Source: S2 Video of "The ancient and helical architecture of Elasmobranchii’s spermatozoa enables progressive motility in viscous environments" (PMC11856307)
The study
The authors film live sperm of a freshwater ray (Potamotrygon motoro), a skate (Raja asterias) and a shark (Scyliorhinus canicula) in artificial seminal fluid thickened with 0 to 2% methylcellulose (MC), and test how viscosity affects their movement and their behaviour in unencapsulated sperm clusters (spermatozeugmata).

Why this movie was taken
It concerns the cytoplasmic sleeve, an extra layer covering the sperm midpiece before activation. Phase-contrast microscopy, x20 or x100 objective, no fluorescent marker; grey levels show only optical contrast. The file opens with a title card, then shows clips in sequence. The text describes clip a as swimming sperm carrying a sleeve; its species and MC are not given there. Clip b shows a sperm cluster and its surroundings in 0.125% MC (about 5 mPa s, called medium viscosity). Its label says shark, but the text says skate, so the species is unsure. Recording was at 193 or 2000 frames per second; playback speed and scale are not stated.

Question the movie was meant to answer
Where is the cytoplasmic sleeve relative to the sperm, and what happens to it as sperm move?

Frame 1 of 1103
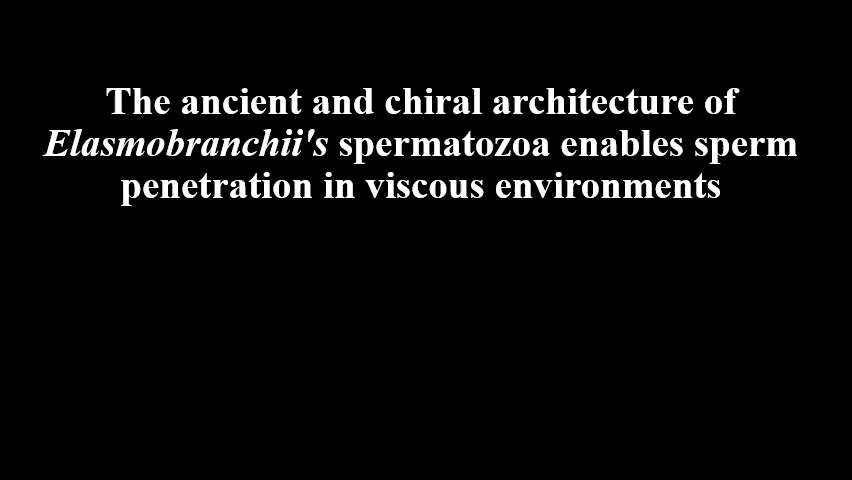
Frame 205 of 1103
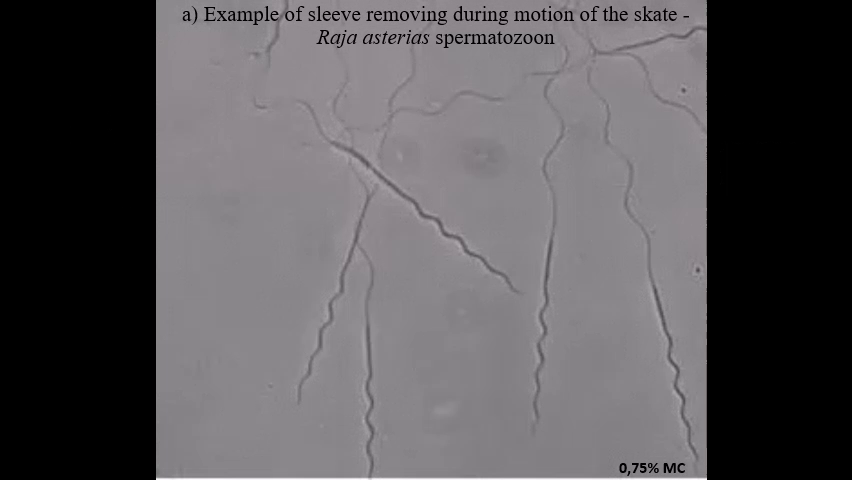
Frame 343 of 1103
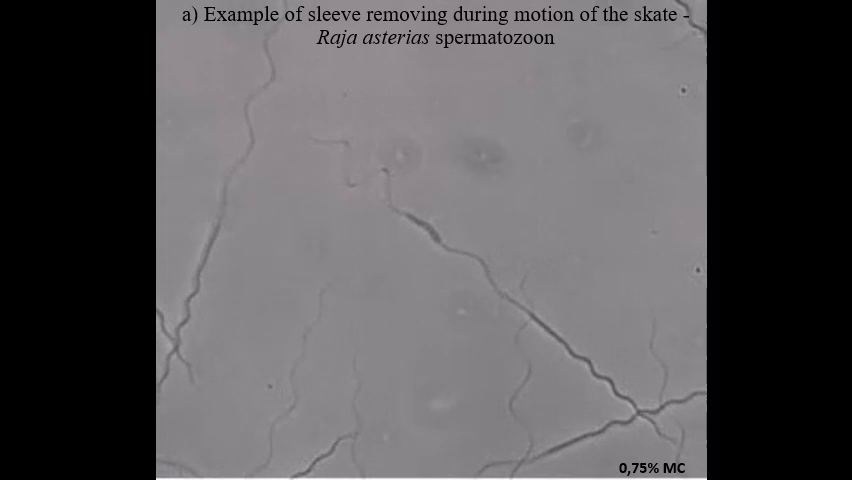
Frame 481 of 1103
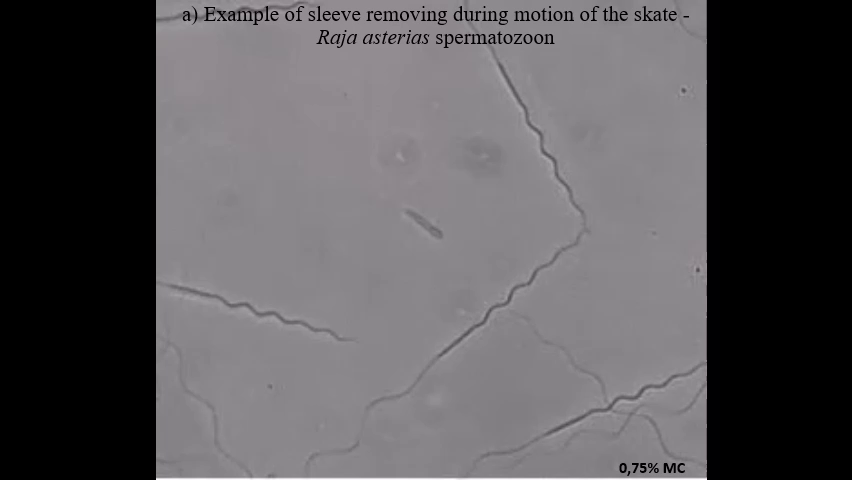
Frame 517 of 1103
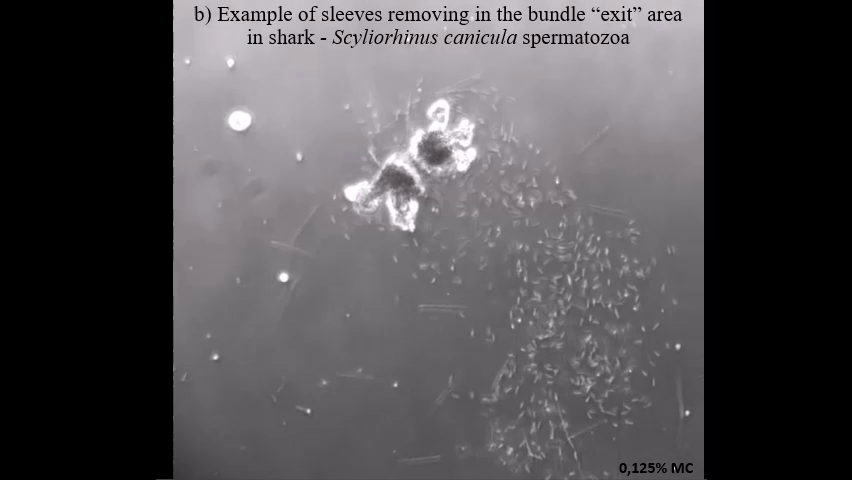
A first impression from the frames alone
The sleeve switches from riding with the cell to standing still, like a bond giving way. Frames: until about frame 279 the sleeve moves with the cell behind a pale notch. By frame 310 bare flagellum separates them, and the sleeve then hardly moves while the cell advances by several sleeve lengths. A tube held only by steady friction should creep back gradually. Inference: a discrete attachment at the midpiece end (membrane fold, annulus-like collar or tight rim) may fail under load, after which friction is low. Backward-travelling bends may also strip it, since the sleeve tilts and is pushed back slightly while still threaded.

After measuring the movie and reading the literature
A sperm's sleeve lets go all at once
In the one skate sperm that could be followed, the loose sleeve rides just behind the midpiece, then lets go within a few frames and stays behind, and at about the same moment the cell starts swimming about one and a half times as fast.

First, the limits: this is one event in one cell (1 of 1). No second release could be tracked in three companion movies, and neither the material of the hold nor the cause of the speed change could be tested.

Skate sperm can leave their cluster wearing a cytoplasmic sleeve, which later comes off. The source paper says it slides progressively down the flagellum because of fluid friction. The first reader saw something sharper: the sleeve rides with the cell, then stands still. Tracking bears this out for that cell.

When clip a begins, the sleeve is already behind the midpiece, separated by a pale notch. Head tip to notch is the same length as head tip to bare midpiece end later, so the sleeve is parked at the junction with the flagellum. Over about 70 frames it shows no net slip (0.009 +/- 0.025 px/frame), though a noisier tracker scattered more. At frame 288 its speed falls from 1.22 to 0.06 px/frame. The change takes at most several frames; a smooth quadratic course fits far worse. The cell then travels about four sleeve lengths while the sleeve shifts a few pixels, forwards, then backwards. The tail leaves it at about frame 430.

The cell also speeds up, from 1.21 to 1.88 px/frame, with the break at frame 290, and later reaches 2.2-2.5. The head tip shows the rise too. Three of three measured sleeve-free neighbours swim at 2.2-3.1 px/frame, some before and some after the slip, so playback did not change. None was followed continuously across it. The sleeve may have been a brake, but this cell's tail also crossed others until about the same time. A neighbour sharing that crossing swam fast, which weakens that rival without excluding it.

What held the sleeve? A threshold of some kind is well supported. In the small-spotted catshark, electron microscopy names a persistent sleeve base beside a cytoplasmic canal, a natural breaking point, but that is another species. A tight rim popping off the midpiece would look identical; a snag on glass is less likely. A large tail bend may be the trigger.

Sliding off is already in print, in the source and in the catshark paper (PMC8532847). The parked phase, sudden onset and speed rise were not found in the passages, Figures 2-4 and searches examined. The reviewer file was unreadable and classical ultrastructure works were not read. Full-rate films of many sleeve-bearing cells, with electron microscopy of the rim, would decide.

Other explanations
1. Tight static fit: the rim grips a short overlap on the midpiece end and pops onto the thinner flagellum. For: same kinetics. Against: nothing in the movie; the overlap is unresolved. About 0.3. Also a threshold, so inseparable from a bond here.
2. External snag on glass or crossing tails. For: the sleeve stops almost dead. Against: the cell does not clearly slow first (1.12 +/- 0.10 after 1.24 +/- 0.09 px/frame), speeds up after, and the sleeve still drifts and tilts. About 0.15.
3. Steady friction, gradual sliding (source wording). For: fits the phase after 288. Against: no net slip before it, and a sharp change. About 0.1 for the onset.
4. Backward bends strip the sleeve. For: a large bend behind the sleeve at about 265-300, backward drift at 325-369. A possible trigger, about 0.3; not separable with one event.
5. For the speed change only: the cell was slowed by tails crossing its own until about frame 280, or its bent rear tail was held, and sped up on clearing them. For: the crossing is visible and ends near the slip. Against: the low-left neighbour, whose tail shares that crossing, swims at 2.9-3.1 px/frame. About 0.3; not excluded.
6. Display artefact. Against: no splice; neighbours are fast both before and after the slip, so playback did not speed up. About 0.03.

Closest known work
PMC11856307 (source, opened): same event; reports sliding off by friction and calls it progressive; no kinetics or speed change in the passages read.
PMC8532847 (opened, passages), nearest outside paper: shark S. canicula; static microscopy, sleeve 'sliding off the midpiece and running the whole flagellum length', likened to the mammalian cytoplasmic droplet; persistent sleeve base and canal. Differs: no live kinetics.
What is left as new: in one skate sperm, a parked phase, a sudden onset of slip and a speed rise at about the same frame.
Not opened, abstracts only: PMC4554921 (mammalian droplet/Hermes body), PMC11817786 and PMC8465936 (boar droplets). Classical elasmobranch ultrastructure works were not found in the open collection and not read.

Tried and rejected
- Apparent widening of the notch at frames 269-285: an artefact of a median background containing the resting sleeve; gone with an 85th-percentile background.
- Head-roll frequency (0.22, then 0.25 per frame) sits at the sampling limit; not used.
- Sleeve darkness flicker (0.209 before, weak 0.156 per frame after): aliased, not used.
- Tip tracking is spoiled by another cell before frame 241 (for example 0.59 px/frame at 207-237) and by cells or the edge after 313; not used.
- The first sleeve-rear tracker was noisy, with outlying distances; replaced by a check but reported.
- Soft-step width of 0.5 frame is spoiled by clipping; not used.
- The 'vertical right' control line missed its moving cell.

